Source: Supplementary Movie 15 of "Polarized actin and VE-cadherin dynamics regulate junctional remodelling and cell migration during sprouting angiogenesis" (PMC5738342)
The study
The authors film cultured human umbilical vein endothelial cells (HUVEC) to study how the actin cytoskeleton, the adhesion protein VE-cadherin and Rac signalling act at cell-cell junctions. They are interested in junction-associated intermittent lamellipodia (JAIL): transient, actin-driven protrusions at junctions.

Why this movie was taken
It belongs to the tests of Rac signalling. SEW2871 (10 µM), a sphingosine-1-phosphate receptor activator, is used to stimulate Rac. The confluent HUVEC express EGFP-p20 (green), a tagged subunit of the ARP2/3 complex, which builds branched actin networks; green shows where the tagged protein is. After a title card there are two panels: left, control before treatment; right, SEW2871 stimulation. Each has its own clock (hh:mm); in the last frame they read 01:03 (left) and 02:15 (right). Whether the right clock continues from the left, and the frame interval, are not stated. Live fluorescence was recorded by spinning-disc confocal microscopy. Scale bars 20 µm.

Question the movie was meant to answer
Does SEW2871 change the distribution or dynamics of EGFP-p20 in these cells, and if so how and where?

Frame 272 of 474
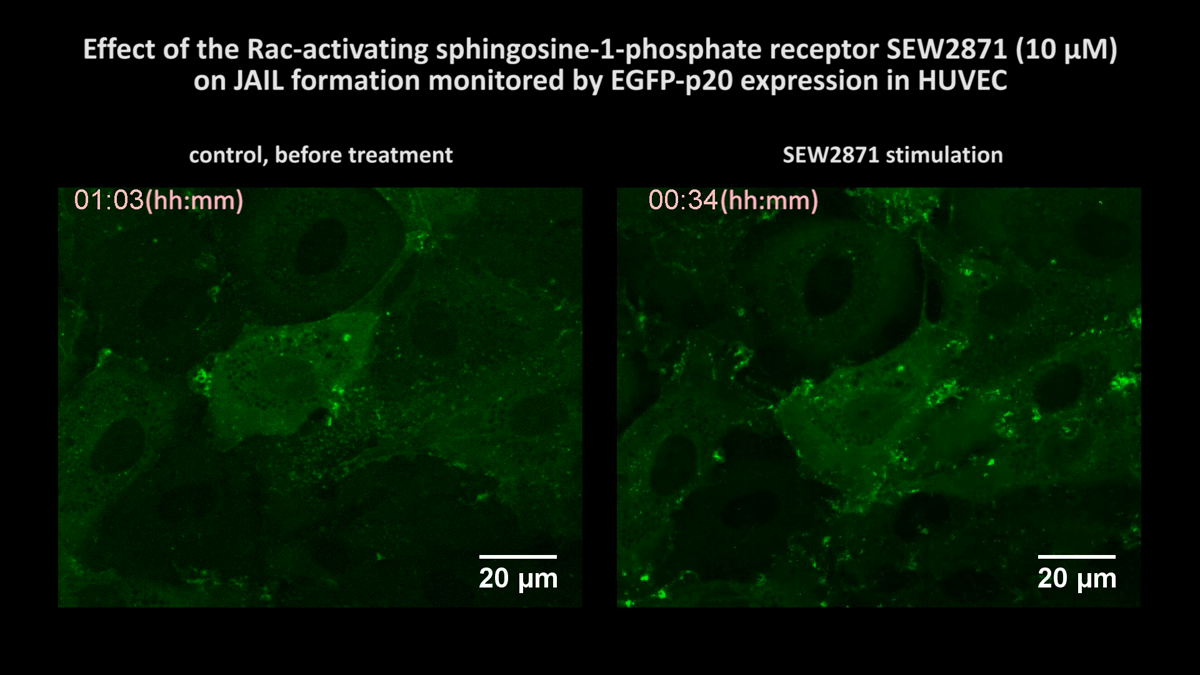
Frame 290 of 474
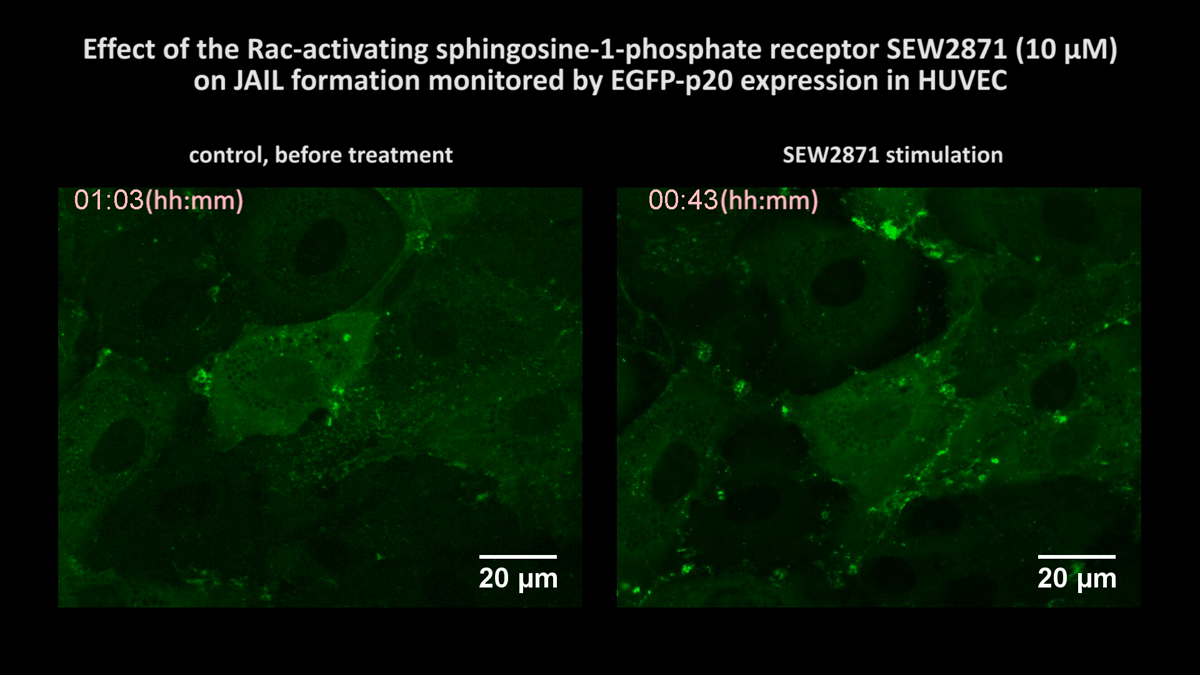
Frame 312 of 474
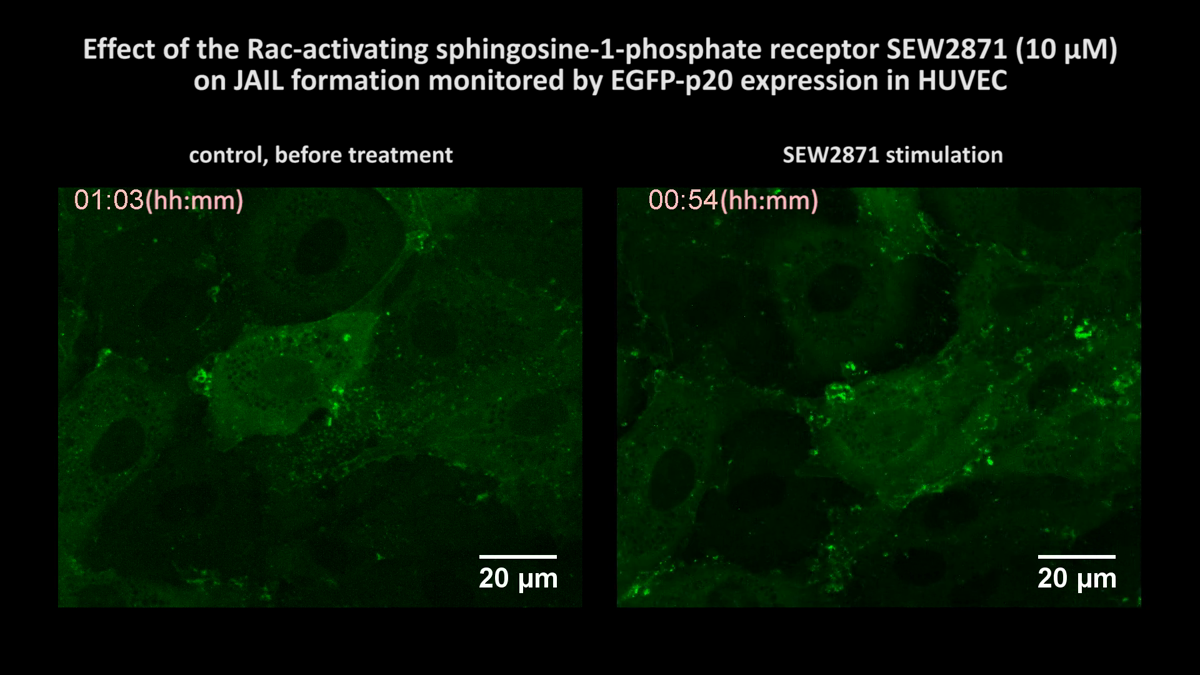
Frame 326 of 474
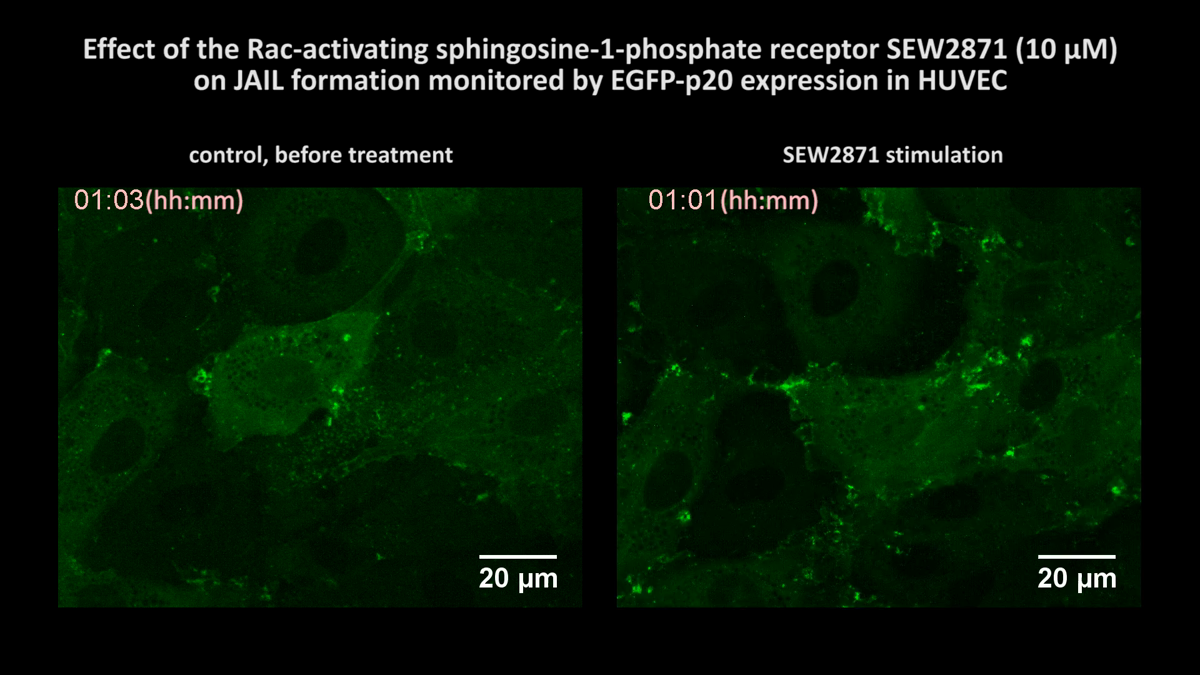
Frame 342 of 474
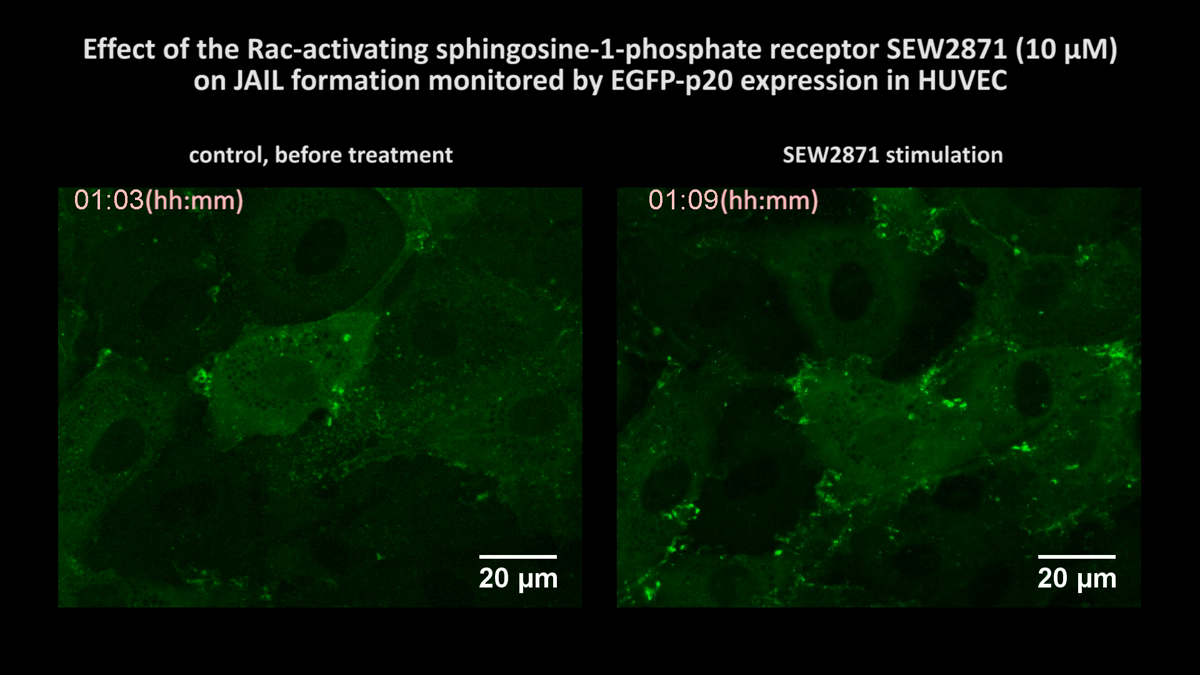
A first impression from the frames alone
A cell withdraws from its neighbours about 40 min before mitosis, and the space is closed by neighbours just as its nucleus disappears. The dark crescent beside the upper neighbour grows from about 60 µm² at 00:33 to over 200 µm² by 01:01–01:15. It stays open although ARP2/3 bursts continue all around it. It then shrinks to under 20 µm² between 01:15 and 01:21, as right-hand neighbours advance an EGFP-p20-lined edge about 8 µm and the cell's nuclear outline fades (01:18–01:20). Adherent cells are known to lose adhesions and retract on entering mitosis, but usually shortly before or at entry. A long one-sided withdrawal, then rapid closure by neighbours, suggests that a G2 cell loosens one contact early. The neighbours may need a mechanical or junctional change at mitotic entry before their protrusions can cover the space. The order of events is seen; the causal link is inferred from one event.

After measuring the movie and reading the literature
Dark crescent by dividing cell: probably no gap
In one filmed division, a dark crescent beside the cell widened and was then quickly covered by neighbours about when its nucleus dissolved, but the dividing cell had not pulled back, and the dark area is more likely thin or faintly labelled cell than an empty gap.

The decisive test is missing. Movie 15 has a single EGFP-p20 channel, so whether the dark crescent is empty cannot be shown directly, and everything below rests on one crescent beside one dividing cell.

The division is real. Nuclear exclusion of EGFP-p20 disappears between 78 and 80 min, the cell cleaves at about 99-102 min and two nuclei appear by about 110-118 min. The crescent also behaves as described: about 57 um2 at 33 min, roughly 200-295 at 61-75 min, 16 at 81 min. The right flank stays open to 72-75 min and is then covered by about 12 um in 6 min. My own earlier statement that closing began at 61 min holds only for the lower corner.

The withdrawal is not supported. In image coordinates the dividing cell's body edge stays in place while the bright neighbours' edge moves about 16 um away, in 2 of 2 rows measured. The neighbours leave, and the neighbours come back.

Is the crescent a gap? More likely thin margin or a weakly expressing cell (about 70% together). Its smoothed minimum, 9.9 grey, lies above the only holes seen, 4.8-6.2; p20 spots and bursts occur inside it; and the body fades smoothly into it. In Movie 3, 1 of 1 cropped cell has a dim p20 rim that carries VE-cadherin signal, so a dim rim there is cell, with the junction outside the bright body in 3 of 4 directions. Against this, the crescent is darker than a known dim cell (11.9), and spot density falls from 2.46 to 0.79 per 100 um2 in the last 12 min before closing. A late true gap stays at about 15%.

Is the covering tied to mitosis? It spans nuclear loss in 1 of 1 event but starts 3-4 min before it. Another dark area, up to 478 um2, is exposed and covered beside a cell that does not divide. That comparison is imperfect, being cut by the panel edge and probably a dim cell. Five other movies gave no assessable monolayer mitosis.

The paper does not report this: text, Fig. 8, Supplementary Fig. 7 and the movie legends treat SEW2871 through JAIL number, overall intensity and sheet shape. The nearest opened paper, PMC7815704, already has JAIL overlapping neighbours and closing gaps; pre-mitotic matrix adhesion loss is PMC6122981. What remains new is a single coincidence in time, with cause untested.

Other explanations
1. True intercellular gap, at least late (64-76 min): about 15%. For: darker than dim cells, few spots late, rapid covering. Against: brighter than the holes, p20 activity inside earlier.
2. Early G2 one-sided withdrawal by the dividing cell: about 5%. For: precedes mitosis. Against: body edge fixed while neighbours leave.
3. Weakly expressing third cell exposed: about 15%. For: expression is mosaic, dim cells nearby. Against: no nucleus in crescent, smooth grading from the body.
4. Neighbour covering coupled to mitotic entry: about 12%, compatible with any of the above. For: 1 of 1, fast phase 75-81 min spans nuclear loss at 78-80 min. Against: begins 3-4 min before visible nuclear loss; lower corner began about 59 min; dark area of up to 478 um2 beside a non-dividing cell is also exposed and covered (71-131 min). That comparison is limited: the area is cut by the panel edge, slightly brighter (median 15 vs 13) and probably a dim cell.
5. Drift, focus or display artefact for the whole event: <5%. Global shifts <=2.75 px per 12 frames.

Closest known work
Nearest opened: PMC7815704, JAIL overlap adjacent cells and close spontaneous gaps in HUVEC. Same: ARP2/3-rich neighbour edges covering space. Differs: no timing to mitosis.
PMC6122981 (opened): matrix adhesions are remodelled in G2, hours before rounding. Differs: cell-matrix, HeLa, no neighbours.
PMC10104879 (opened): mitotic cells weaken matrix adhesion but strengthen cell-cell adhesion. Differs: HeLa force measurement; argues against contact loss.
PMC7619237 (opened): human endothelial cells in 2D round classically at mitosis. Differs: neighbours not examined in passages read.
PMC9106588 (opened by keyword): focal adhesion disassembly at mitotic entry.
PMC4696517, PMC7132200, PMC11744050: abstracts only.
Left as new: one temporal coincidence between neighbour covering and nuclear loss. I found no paper aligning these in endothelium in 9 searches of open papers.

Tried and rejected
My first draft said closing began at about 61 min; image-frame edges reject that for the right flank, which stays open to 72-75 min. It also gave 3-4 um of body narrowing; that is mainly nuclear displacement. Spot density as proof of cell inside is weak: it falls to 0.79 late. Dark area by the non-dividing cell is a limited control, not a clean counterexample. Ray detection failed before about 15-20 min. Movie 14 phase panels are too small to time contacts.

